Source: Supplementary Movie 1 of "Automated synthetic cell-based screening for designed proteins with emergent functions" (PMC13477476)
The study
The authors built an automated microfluidic platform that encapsulates DNA with a cell-free expression system (PUREfrex2.0) in water-in-oil droplets about 20 µm across, held by surfactant in mineral oil, and images them in a well plate. They used it to screen computationally redesigned variants of E. coli FtsZ, a bacterial tubulin homolog that can form filaments using GTP.

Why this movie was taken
It shows one redesigned FtsZ variant from well G5 being made inside droplets. There are no living cells; the round objects are droplets. The supplement calls the variant mpnnFtsZv16, while the main text assigns G5 to mpnnFtsZv18, so its number is unsure. FtsZ carries an internal Venus tag, shown in green, so green reports where FtsZ is and how much there is. Single panel, confocal, 20x air objective, 30 °C. The printed clock runs from 01h10m to 15h20m; the stated interval for this screen is 17.5 min. The scale bar has no printed length, and it is drawn much shorter in the first frame than in the last.

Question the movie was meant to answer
How do the amount and spatial organisation of this FtsZ variant inside the droplets change over time during cell-free expression?

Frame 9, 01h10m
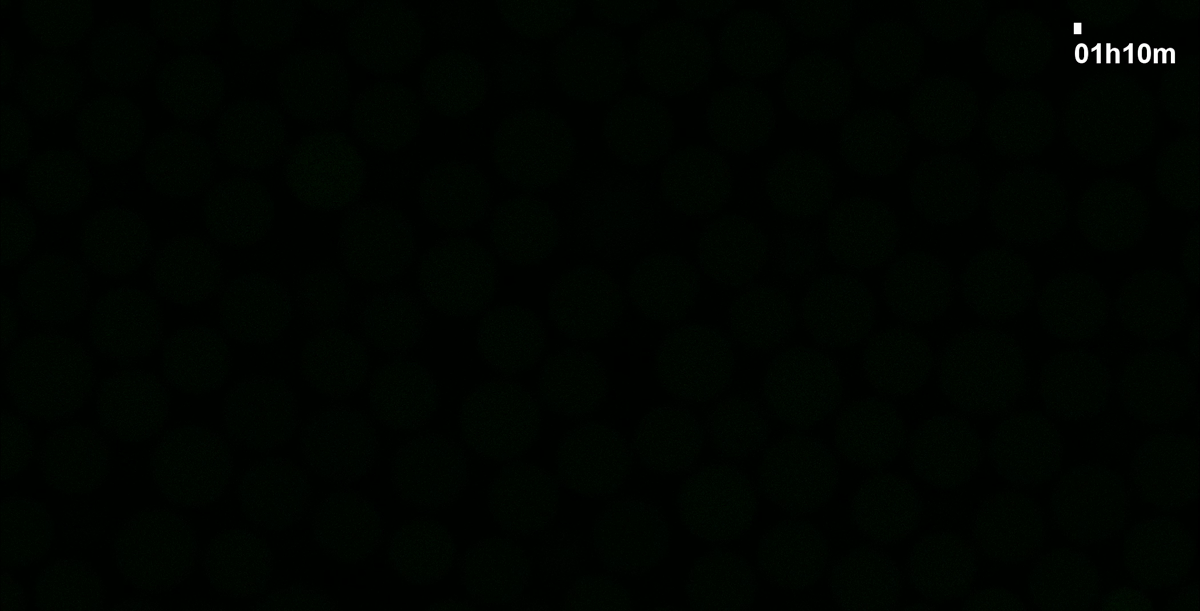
Each droplet is a closed, cell-sized reactor: oil and surfactant enclose template DNA and PUREfrex2.0, a reconstituted mix of ribosomes, tRNAs, translation factors, RNA polymerase and an energy supply. The polymerase transcribes the FtsZ gene, ribosomes translate it, and the internal Venus tag becomes visible once it has folded and its chromophore has matured, so signal lags synthesis somewhat. In E. coli, FtsZ monomers bind GTP and join head to tail above a critical concentration; the filaments associate laterally, are tethered to the membrane by FtsA and ZipA, and turn over as GTP is hydrolysed. The experiment asks whether a redesigned FtsZ still assembles as its concentration climbs, and in what form, probably without those partners, since none are mentioned.

By 1 h 10 min the droplets hold a little FtsZ-Venus, nearly all of it newly made: at the start of the recording they can hardly be told from the surrounding oil, and most become clear only by about 50 min. The signal fills each lumen evenly, with no resolvable filaments, clusters or rim enrichment, as expected for dispersed protein, although short filaments would be too small and faint to see. One droplet is ahead of its neighbours from the outset, rising above the oil by about 17 min, perhaps because it received more DNA or more active machinery; the faintest, blurred ones probably lie partly outside the focal plane.

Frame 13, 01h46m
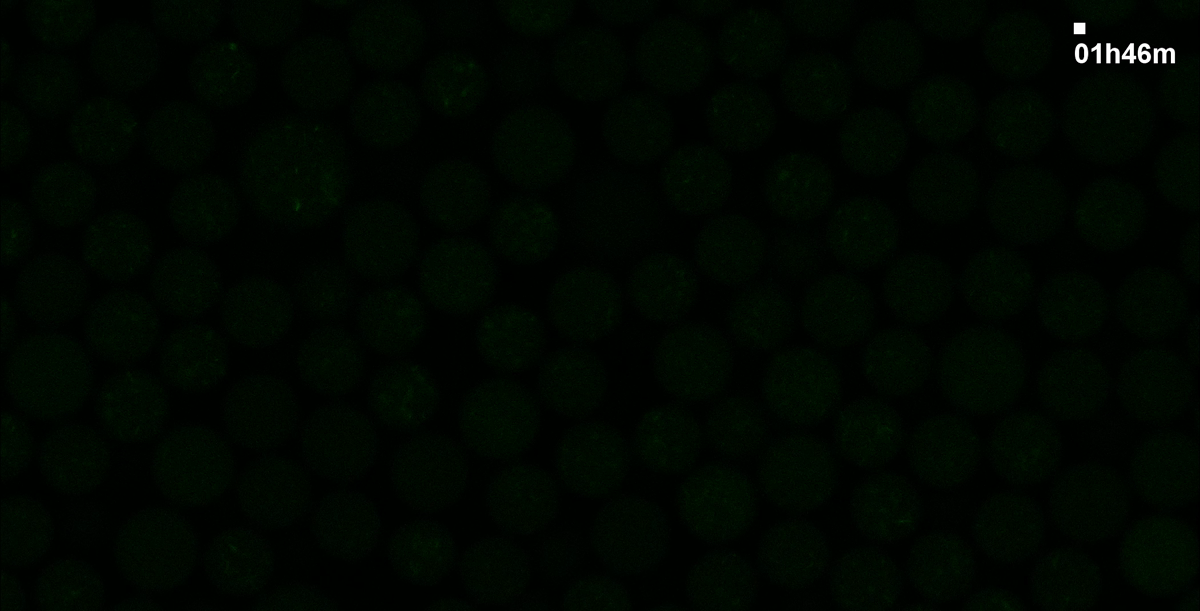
FtsZ-Venus is accumulating and, in many droplets, has passed from dispersed protein to visible assemblies. At equal brightening, lumens grow steadily brighter, so translation is continuing. The most advanced droplet formed patches first, by 1 h 28 min; by 1 h 46 min many others hold scattered specks and short, irregular streaks over a diffuse background. That order, with accumulation preceding assembly, fits polymerisation above a critical concentration followed by bundling, but disordered aggregation is not excluded at this resolution.

Concentration is not the whole story: several large droplets with a strong diffuse signal remain smooth while smaller ones are speckled. Focal depth or slow nucleation might explain this. The assemblies form no continuous rim, so nothing yet indicates recruitment to the interface.

The leading droplet has probably fused with a neighbour: one larger droplet now lies between their former positions and the neighbour is gone. Its brightest patches remain on the leader's side, suggesting that they survived the merger without fully dispersing.

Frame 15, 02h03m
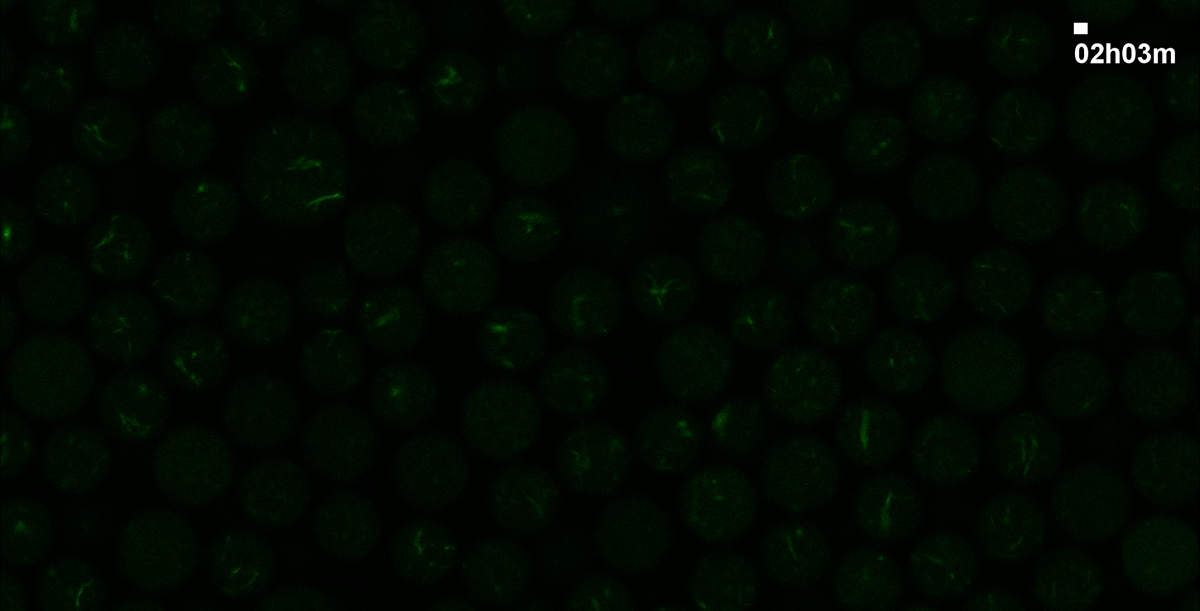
FtsZ-Venus has reorganised within one 17-minute interval, from scattered specks and short streaks into fewer, longer and brighter bundles. Many droplets now hold rods, gently curved strands or branched, star-like clusters, some spanning about half the droplet's width. Elongated shapes favour filament assembly over the disordered aggregation left open earlier, although compact patches persist in some droplets. Single FtsZ filaments are only nanometres thick, so each visible strand must contain many. Probably filaments lengthen as new protein is made, while lateral attraction or crowding gathers them; how much is growth and how much is merging of existing pieces cannot be resolved at this interval.

The large, probably fused droplet also carries long bundles, so size alone does not prevent assembly. Yet several large droplets, including one with a strong diffuse signal, still look smooth, which keeps slow nucleation plausible. Most bundles cross the lumen, and no continuous ring or rim has formed.

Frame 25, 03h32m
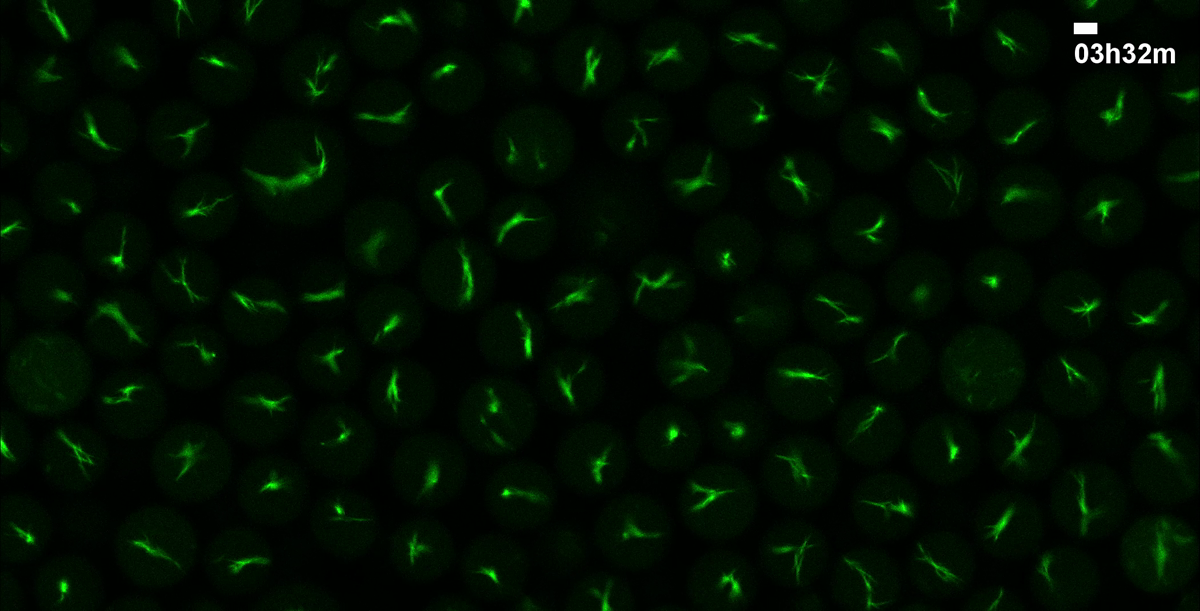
Most droplets have gathered their FtsZ-Venus into one or a few thick, often branched bundles, replacing the scattered pieces of 2 h. In droplets followed throughout, several short streaks gave way to one brighter strand or star over roughly an hour, so coalescence probably accompanies growth from continuing synthesis. The lumen around these bundles stays dim while the bundles brighten, suggesting that most newly made protein joins them.

The smooth large droplets were mostly late, not incapable: several passed through specks, then bundles. The two most persistent stayed diffuse until 3 h 14 min and show only fine specks and streaks now. Random nucleation alone would favour larger volumes, so composition, dilution or surface-to-volume ratio may contribute to the delay.

Bundles change orientation between time points, suggesting that they are not firmly anchored. The fused droplet's long bundle now curves near its boundary, probably bent by confinement; no droplet shows a closed ring.

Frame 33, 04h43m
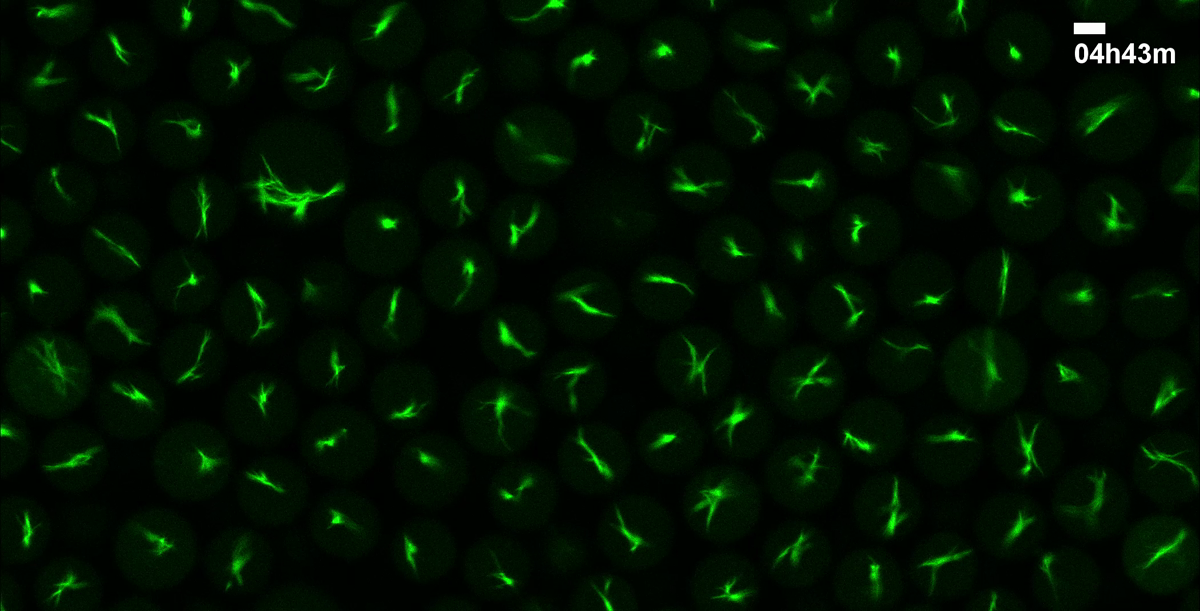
The last holdouts have now assembled: the two large droplets that held only fine specks and streaks at 3 h 32 min each gather FtsZ-Venus into a branched bundle. One showed a clear cluster by 4 h 07 min, the other by 4 h 25 min, so they follow the same sequence as the rest, only later. Their lumens remain brighter than most neighbours', suggesting a larger unassembled or unresolved pool.

Elsewhere the architecture is largely set, and modest brightening of bundles over dim lumens suggests continued incorporation. Bundles in small droplets keep tumbling: below the fused droplet, one changes from a rod to a compact spot, probably partly by turning end-on. Some compact patches noted earlier may therefore be elongated bundles rather than disordered aggregates.

The fused droplet's curved bundle opened into a branched network by 4 h 07 min, then kept nearly the same shape and position. Its ends reach close to the boundary, so it is probably wedged there; specific attachment is not shown.

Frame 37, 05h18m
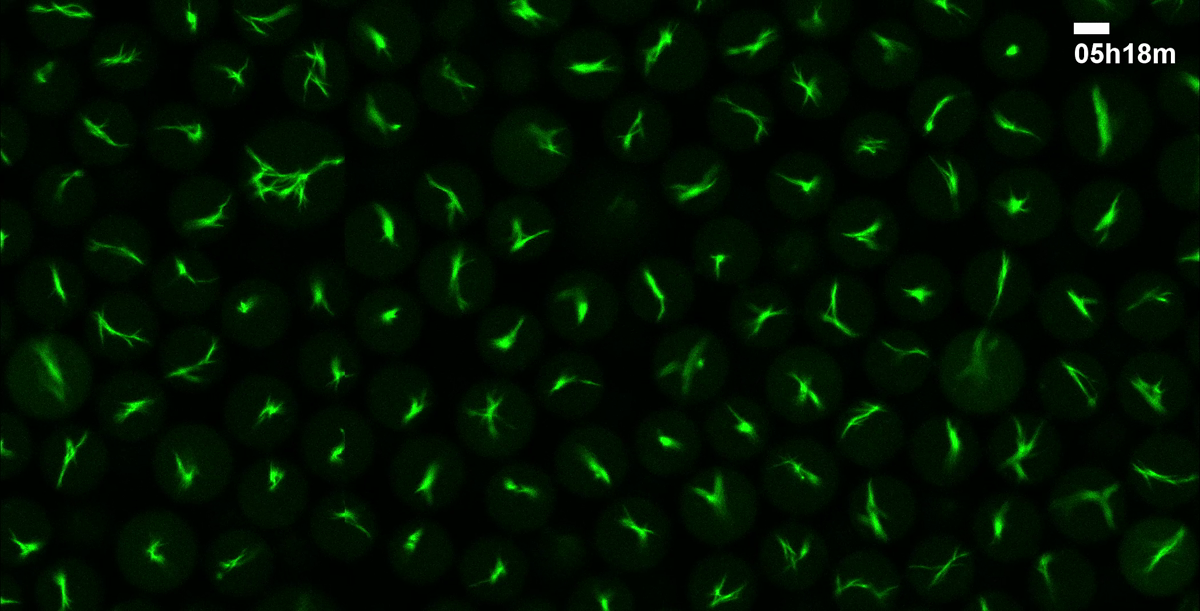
FtsZ-Venus is now rearranging its existing bundles more than making new ones: nearly every droplet keeps its assembly, overall signal changes little, and most differences are in pose. Beside the fused droplet, a compact spot becomes an elongated bundle by 5 h and remains one, supporting the earlier idea that some compact patches were bundles seen end-on. Lower down, a star looks almost linear at 5 h, then star-like again at 5 h 18 min, which probably reflects tumbling through a thin optical slice rather than disassembly and rebuilding. Some flexing is also likely.

The fused droplet's network keeps its branching, but one arm has swung along the boundary and the body sits nearer the droplet's middle. It is therefore less firmly wedged than I suggested, and fixed attachment looks less likely.

In the two late large droplets, the bundles still lie in a brighter lumen. One now shows a denser streak instead of a splayed cluster, either from bundling or a changed viewing angle.

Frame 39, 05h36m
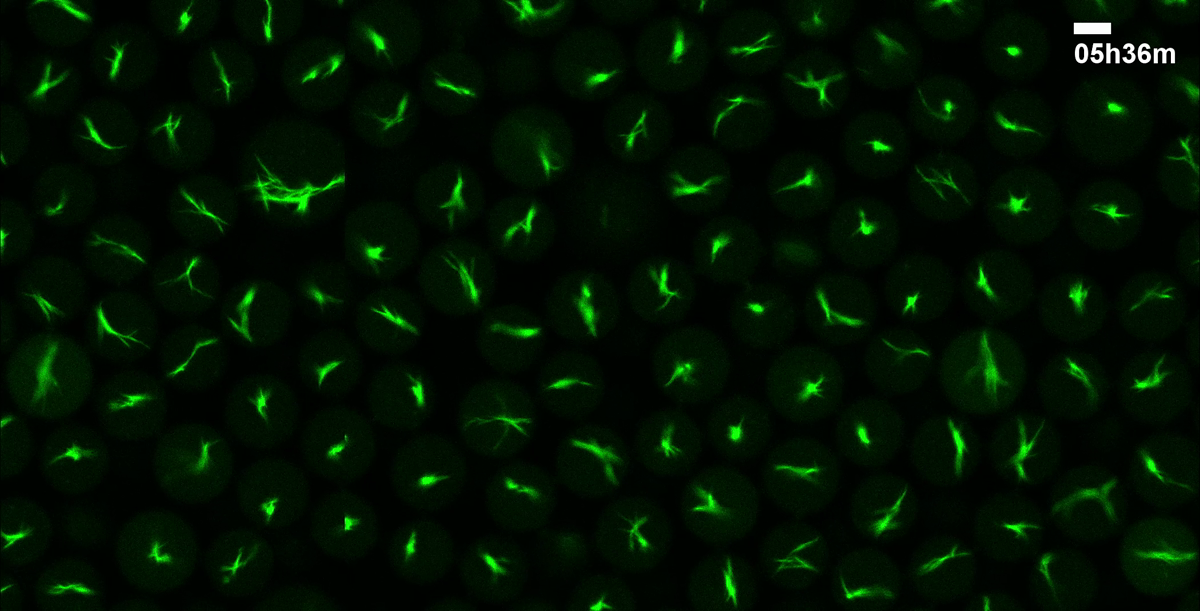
FtsZ-Venus stays in its existing bundles while those bundles keep turning inside the droplets, with no clear net growth or loss. The changes run both ways. Near the fused droplet, two compact clusters become long bundles, while an elongated one becomes a compact star. At the far upper right, a large droplet's long rod shrinks to a bright spot, most simply because it now points along the optical axis. Wholesale disassembly would probably brighten the lumen, and that is not evident.

Brownian rotation is probably enough: a free rod about 10 µm long in a water-like fluid should reorient within minutes, so 17 minutes can erase its earlier direction. Drag rises steeply with length, and walls add more, which fits the fused droplet's large network keeping its branching and boundary-reaching arm while its body flattens. Some bending is likely there. Subunit turnover by GTP hydrolysis could continue unseen, since steady brightness cannot reveal exchange.

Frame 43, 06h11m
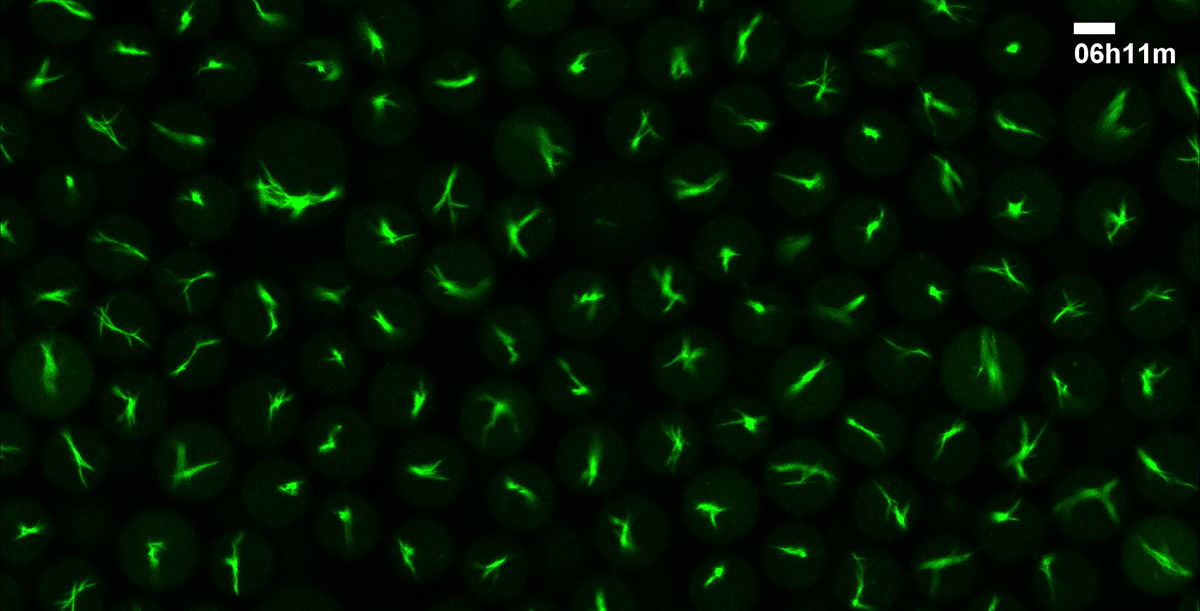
FtsZ-Venus keeps its bundles intact while many of them turn, with no clear net gain or loss. The clearest test is the large droplet at the far upper right: its bright spot persists at 5 h 54 min, then becomes a long, splayed bundle by 6 h 11 min. Recovery of that length over a still-dim lumen supports the end-on reading. Near the middle, a four-armed assembly narrows to a tapered bundle and then shows splayed arms again, so branched assemblies probably tumble as units, with some bending.

My Brownian estimate does not apply everywhere. Several bundles, including thin curved strands and one short, kinked bundle, hold nearly the same pose throughout. Long ones may be wedged between walls; the short one may be stuck at the interface, though neither contact is shown.

The fused droplet's network looks denser along its lower side, from compaction or a changed view. A straight image seam cuts its side, making the arm's boundary contact less certain.

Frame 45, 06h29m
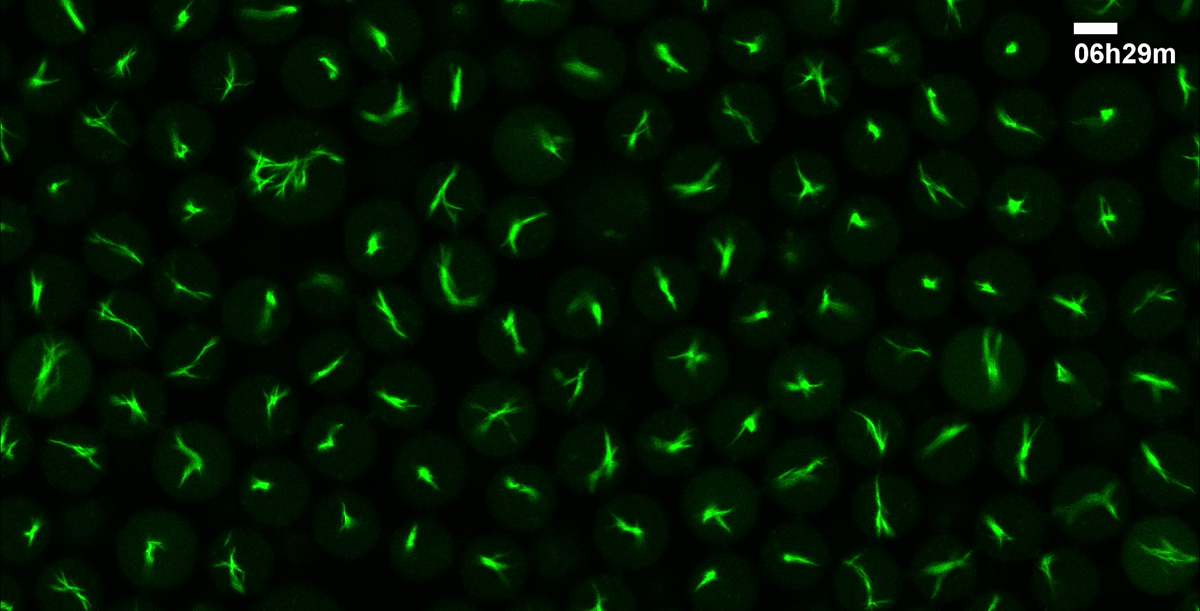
FtsZ-Venus still keeps its bundles while they turn, and the fused droplet's network now shows its construction most clearly. The dense mass along its lower side has become an open, tree-like mesh across mid-droplet: a curved spine carrying several finer side bundles, with one arm still reaching outward. Last interval's density was therefore more likely overlapping strands seen from another angle than lasting compaction, though reversible loosening is possible. The strands probably share filaments or stick laterally at the branch points, which would hold the network together as it moves.

Below and to its right, a curved bundle shifts around the droplet's periphery while keeping its bow, so it can slide or roll near the interface. Confinement may impose that bend, but intrinsic filament curvature could contribute.

The far upper-right bundle returns to a bright spot, again consistent with turning end-on. Some thin strands and the short kinked bundle remain almost unmoved, so mobility still differs between droplets.

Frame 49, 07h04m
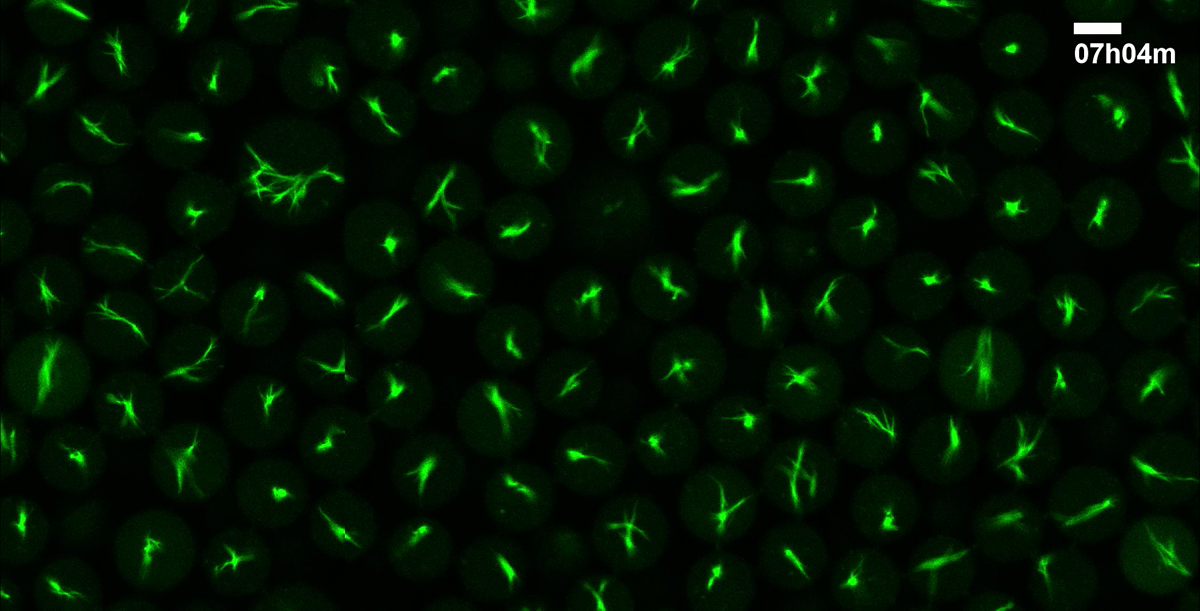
FtsZ-Venus stays in its established bundles with no clear net growth or loss, and the branch points now look mechanically stiff. In the droplet just right of the fused one, a Y-shaped bundle keeps its orientation, and the angle between shaft and side branch, for the full 35 minutes. Loosely touching strands would probably swing or slide apart, so interwoven filaments or strong lateral contacts seem likelier. Contact with the droplet wall could also be holding it still. The fused droplet's tree-like mesh also persists, its spine sagging slightly, so the loosening considered last time has not reversed.

Other assemblies still tumble. Below the fused droplet, a compact spot spreads into a star by 6 h 47 min and is compact again by 7 h 04 min, too reversible to suggest lasting disassembly. The bowed bundle I described as keeping its shape now appears as a short, splayed one near the boundary, so either it has turned out of the optical slice or its bend was not fixed. A blurred bundle nearby sharpens, probably by moving into focus rather than growing.

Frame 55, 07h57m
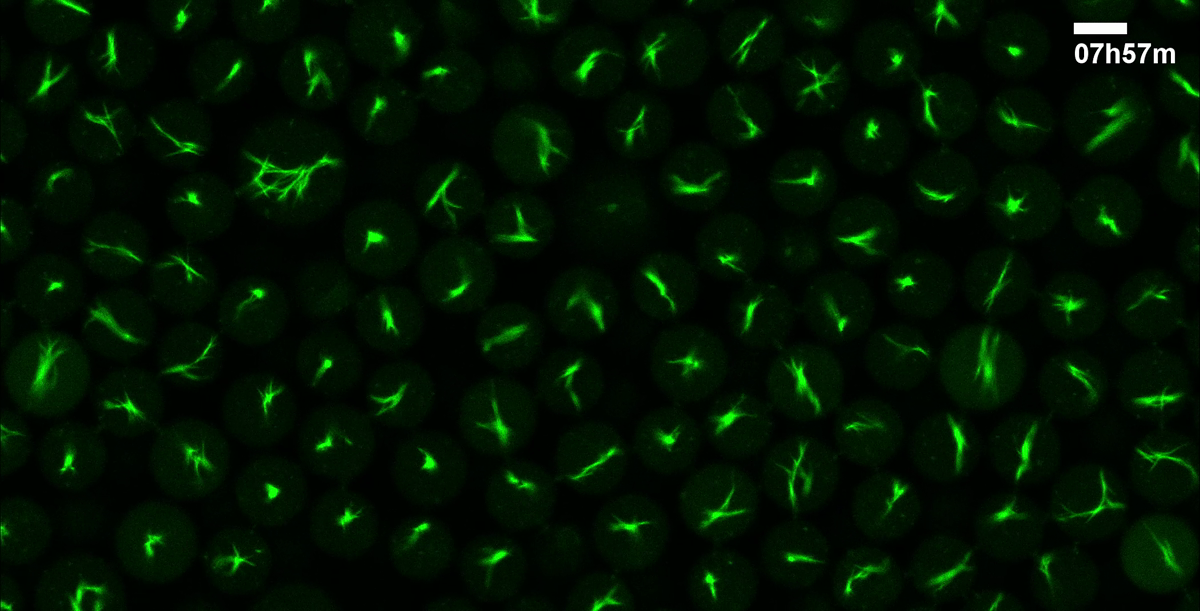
FtsZ-Venus remains mostly in its established bundles, whose turning shows that simple outlines can hide branched structures, but a second population is appearing: small specks are scattered in more than half the droplets by 7 h 57 min, against about a quarter an hour earlier. The bundles still hold nearly all of their signal, so these early specks are more likely small aggregates of other FtsZ than fragments of dissolving bundles.

Toward the lower right, a long rod becomes a three-armed assembly by 7 h 22 min and keeps its branches to 7 h 57 min. Right of the Y-shaped bundle, a compact body becomes two crossed arms. Rotation is the simplest explanation, though bending or opening may contribute.

In a small droplet below and right of the fused one, the bundle vanishes by 7 h 57 min while the lumen stays dim. Disassembly should have brightened the lumen, so the bundle has more likely left the optical slice.

The Y-shaped bundle has now held its pose for nearly 90 minutes, with one arm ending at the wall where the droplet meets its lower neighbour, so attachment or wedging there probably holds it. The fused droplet's mesh flattens into a dense arc at 7 h 22 min, then reopens, so its open state was not settled: a persistent network is probably rocking and flexing.

